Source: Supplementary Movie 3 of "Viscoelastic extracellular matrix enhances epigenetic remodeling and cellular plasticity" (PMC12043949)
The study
The authors culture primary fibroblasts from adult mouse ears on RGD-coupled alginate gels. The gels differ in stiffness (2, 10 or 20 kPa) and in stress relaxation: elastic (covalently crosslinked, little relaxation), slow-relaxing or fast-relaxing (both ionically crosslinked, viscoelastic). They ask how these properties affect the nucleus, chromatin and cell reprogramming.

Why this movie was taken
It is one of a set of live recordings of the nuclear lamina on 2 kPa gels, two movies for each gel type. This is the first of the two on the elastic gel. The fibroblasts express GFP-tagged wild-type lamin A from a retroviral vector; green shows lamin A, a component of the nuclear lamina. Single panel, time-lapse fluorescence microscopy. The printed clock runs from 0 to 30 min over 7 frames (about 5 min apart if evenly spaced). Scale bar 5 µm. Time since seeding and whether frames are single optical sections are not stated.

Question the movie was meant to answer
What do the shape and the lamin A pattern of the nucleus do over half an hour on a soft elastic gel?

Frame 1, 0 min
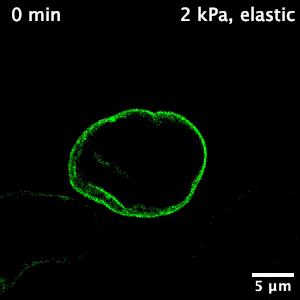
The fibroblast nucleus is enclosed by a lamina, a thin meshwork of lamin filaments under the inner nuclear membrane. Lamin A helps this shell resist deformation and anchors chromatin at the periphery, while LINC complexes connect the envelope to actin and other cytoskeletal filaments. In other work, the lamina of a rounded fibroblast has more area than its volume needs and stores the excess in folds, which smooth out as the cell spreads and the nucleus flattens (PMC10308086). On a soft gel fibroblasts often spread less, so folds may persist. This gel also relaxes little, so it stores the load when the cell pulls. The recording tests whether the lamina holds or changes its shape under those conditions over half an hour.

At the start the nucleus is a closed, slightly irregular oval, about 16 by 13 µm, with lamin A in a continuous rim and little signal inside, as expected if most visible protein is assembled at the envelope. The envelope is not fully taut: it dips in a sharp notch on one long side, and a second lamin line inside the opposite margin, continuing more faintly around the adjacent end, probably marks a fold. The faint interior streak may be a shallow wrinkle grazed by the focal plane. A small dense spot on the rim could be a local crease or lamin accumulation; overexpression could contribute. Faint neighbouring outlines are probably nuclei expressing less GFP–lamin A or lying out of focus; the nearest lies within about 1 µm of the folded side.

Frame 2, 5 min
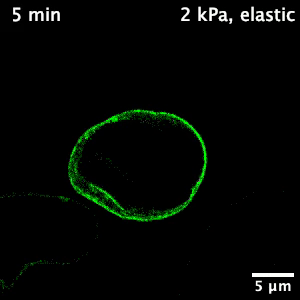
The lamina keeps its overall form over these five minutes while its shallow indentations ease. The sharp notch on the long side flattens to a slight dip, and the shallow concavity outside the fold straightens, yet the nucleus keeps nearly the same length and width. Local smoothing without overall expansion suggests a small shift in the forces on the envelope, perhaps relaxed cytoskeletal pushing or pulling at the notch, or slight nuclear rotation, rather than swelling. Lamin filaments turn over slowly in interphase in other work, so the existing meshwork is probably bending rather than being rebuilt.

The inner lamin line and the dense rim spot persist, so the deeper fold is more stable than the notch. The interior streak has nearly vanished; a wrinkle may have flattened, but a small focus change could also remove it and soften the notch, since the neighbouring outlines fade slightly too.

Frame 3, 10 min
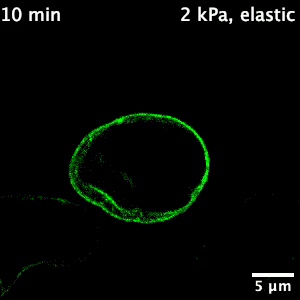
The lamina keeps flexing locally while the nucleus holds its size, still about 16 by 13 µm. The notch on the long side is now gone, leaving a smooth arc, but the margin outside the fold dips inward again after straightening earlier. The envelope is therefore not tightening everywhere. Slack may be shifting between regions as actin, microtubules and intermediate filaments change their local load, with lamin A and the underlying chromatin limiting the deformation.

The inner lamin line persists, and its end toward the nearby rim now merges into a broader, diffuse lamin A patch, as if the fold is tilting or spreading there. The dense rim spot remains but sits slightly farther along the envelope, hinting at a rotation of a few degrees; the whole nucleus's small displacement may be drift.

A short interior lamin patch has returned, so the earlier fading was not lasting flattening of a wrinkle; a changing focal plane or a shallow fold moving through it could explain both.

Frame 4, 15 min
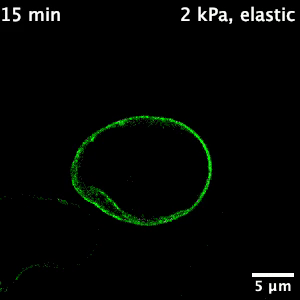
The lamina keeps its overall form, and its outline changes again only in slack regions. The nucleus stays about 16 by 13 µm, with a smooth arc where the early notch was. The margin outside the fold straightens again, so that shallow dip comes and goes, as a compliant shell might bend under small changes in cytoskeletal load.

The deep fold persists, but its inner lamin line dims by about a third and its end becomes diffuse, although the rim beside it stays bright. The fold's wall is probably lying more obliquely to the focal plane rather than losing lamin A, which in other cells exchanges with a half-time of about 140 min (PMC539277). Elsewhere the lamin band thins at both ends of the nucleus and along the rest of the folded side, and the interior patch almost disappears. Sharpening in so many places at once, together with fainter neighbouring outlines, favours a change of focal plane over real tightening of the envelope.

The dense rim spot dims but keeps its place on the envelope, so the suggested rotation does not continue. Since the start the nucleus has moved about 1 µm, and the neighbouring outline only about half as far and in a partly different direction. Some of this displacement is therefore drift, but part is probably movement of the nucleus itself.

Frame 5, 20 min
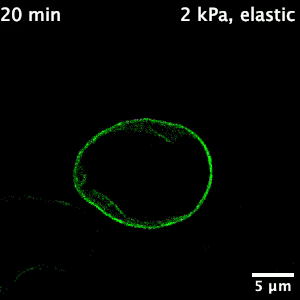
The lamina buckles in a second place, on the long side opposite the deep fold. An inner lamin A line now runs obliquely inward from the rim, reaching nearly 3 µm deep, with diffuse signal between the two, and the outer contour beside it has flattened slightly from its smooth arc. Since this is the side that carried the early notch, that stretch of envelope probably stayed slack and is wrinkling again, so the earlier smoothing was not lasting tightening. The nucleus remains about 16 by 13 µm, which argues for local bending under shifting cytoskeletal load rather than shrinkage.

A small lamin loop also stands out inside the end nearest the deep fold, probably another shallow wrinkle; a fainter inner line ran along this end until 10 min, so slack may have been there already. A slight focus change could bring existing wrinkles into view, but it would less easily explain the flattened contour, and the rim at the far end stays just as sharp.

The deep fold persists, though its inner line is fainter and more diffuse. The dense rim spot barely stands out; it may have been a transient crease, but the whole label is dimming, so it could also have left focus or faded from view.

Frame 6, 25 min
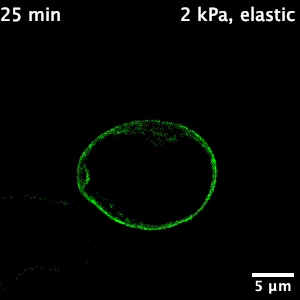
The lamina's folds rearrange while the whole nucleus keeps its size, about 16 by 13 µm. The deep fold, present since the start, is largely lost from view: its inner lamin A line breaks into faint specks while the rim beside it stays as bright as before, so general dimming of the label does not explain the loss. The margin outside it stays flattened, so that stretch has probably not become taut; the fold may have opened partly or slid out of the focal plane. The neighbouring loop at the end of the nucleus sharpens, perhaps because slack has shifted there.

On the opposite long side, the oblique lamin line gives way to a diffuse patch reaching about 2.5–3 µm inward, beneath a fainter rim. The wrinkle's wall probably now lies more obliquely to the focal plane. The two long sides change in opposite ways, one rim sharpening to a line as the other spreads into a sloping band. That is what a slight roll of the nucleus about its long axis would produce, whereas refocusing alone on an unchanged, symmetrical nucleus would tend to alter both sides alike. Rolling could therefore account for part of the apparent fold movement.

The nucleus shifts roughly 0.5 µm relative to its nearest neighbour, further evidence of movement of its own.

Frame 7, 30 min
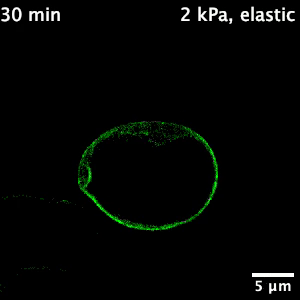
The lamina remains folded and keeps redistributing its folds, while the nucleus ends at the size it began, about 16 by 13 µm. The last specks of the original deep fold vanish, leaving a single sharp lamin A rim that is straight to slightly concave. Beside it, the loop at the end of the nucleus grows: its inner line is stronger although the label as a whole has dimmed, diffuse lamin A fills the gap to a fainter outer rim, and the contour kinks where they meet. This wrinkle has now strengthened over three frames, so it is probably a real infolding that takes up some of the slack. On the long side that carried the early notch, the diffuse patch spreads along the margin, consistent with a sloping or wrinkled wall. The contrast between this broad band and the thin rim opposite is now at its greatest, which again fits a slight roll of the nucleus and means that some folds may have turned out of the plane rather than opened.

Over half an hour, lamin A stays at the envelope with no visible gap, although a brief membrane rupture could escape this label. The envelope bends locally, probably under shifting cytoskeletal load, without visibly smoothing out all round. Whether low stiffness or elasticity causes this needs the other gels.

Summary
Lamin A forms a meshwork under the inner nuclear membrane that resists deformation, while LINC complexes pass cytoskeletal forces to the envelope. Here this shell bends locally, without gross nuclear deformation. The nucleus stays about 16 by 13 µm, its outlined area constant within about 2%. At 0 min it has a sharp notch on one long side and a deep fold, seen as an inner lamin line, on the other. The notch eases by 5 min and is gone at 10 min. The margin outside the fold dips and straightens between 0 and 15 min, and the inner line becomes diffuse. At 20 min the formerly notched side wrinkles again, and a small loop stands out at the end nearest the fold. By 25–30 min the original fold is lost from view, the loop has grown, and a band of diffuse lamin A about 2.5–3 µm deep covers the previously notched side. Slack probably moves around the envelope as cytoskeletal load changes. However, one long side sharpens as the other spreads into a sloping band, so a slight roll of the nucleus probably contributes, and a focus change probably contributes at 15 min.

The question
The nucleus keeps its size and oval form but remains wrinkled. Its lamin A stays largely at the rim, in a pattern that rearranges over minutes: the notch disappears (0 to 10 min), the deep fold fades (15 to 30 min), and new infolded lamin appears (20 to 30 min). Total lamin A signal falls by about 40%, as bleaching and focus change could cause, but the new infoldings brighten against that trend and the rim beside the lost fold does not dim. I see no gap in the lamina, and no sustained rounding or smoothing all round. The movie answers the descriptive question partly. The stable outline is clear, but without height information fold movement cannot be fully separated from nuclear roll. One nucleus on one gel also cannot show whether softness, elasticity or lamin A overexpression causes the wrinkling. In the companion recordings, the second elastic-gel nucleus keeps its notch, those on slow-relaxing gels refold more extensively, and those on fast-relaxing gels change little in outline. A stable outline is therefore not unique to the elastic gel in this small set.

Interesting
First, the nucleus moves about 1.9 µm over the movie, while a marked point on the neighbouring outline moves about 0.5 µm, and its long axis turns by about 7°. This favours real nuclear movement over stage drift alone (moderate confidence). Cytoskeletal pulling could both move and wrinkle it. Imaging actin, microtubules and fixed beads in three dimensions, with myosin or dynein inhibition, would test this and would also separate rolling from refolding.

Second, the deep fold lies beside a neighbouring outline that is only about 0.6 µm away at the start. The gap widens to about 1.3 µm as the nucleus moves off and the fold fades. Crowding or contact could have loaded that stretch of envelope and then released it (low confidence). Membrane labelling and comparison with isolated cells would test this.

Third, the nuclear interior stays dark, although in other work soft surroundings promote lamin A/C phosphorylation and, it is thought, its move to the nuclear interior (PMC7588210). Most GFP–lamin A may remain assembled here, but the display cuts dim signal to black, and the second elastic-gel nucleus does show interior signal, so a soluble pool cannot be excluded (low confidence). Raw rim-to-interior intensities, FRAP and phospho-lamin staining across the gels would test this.

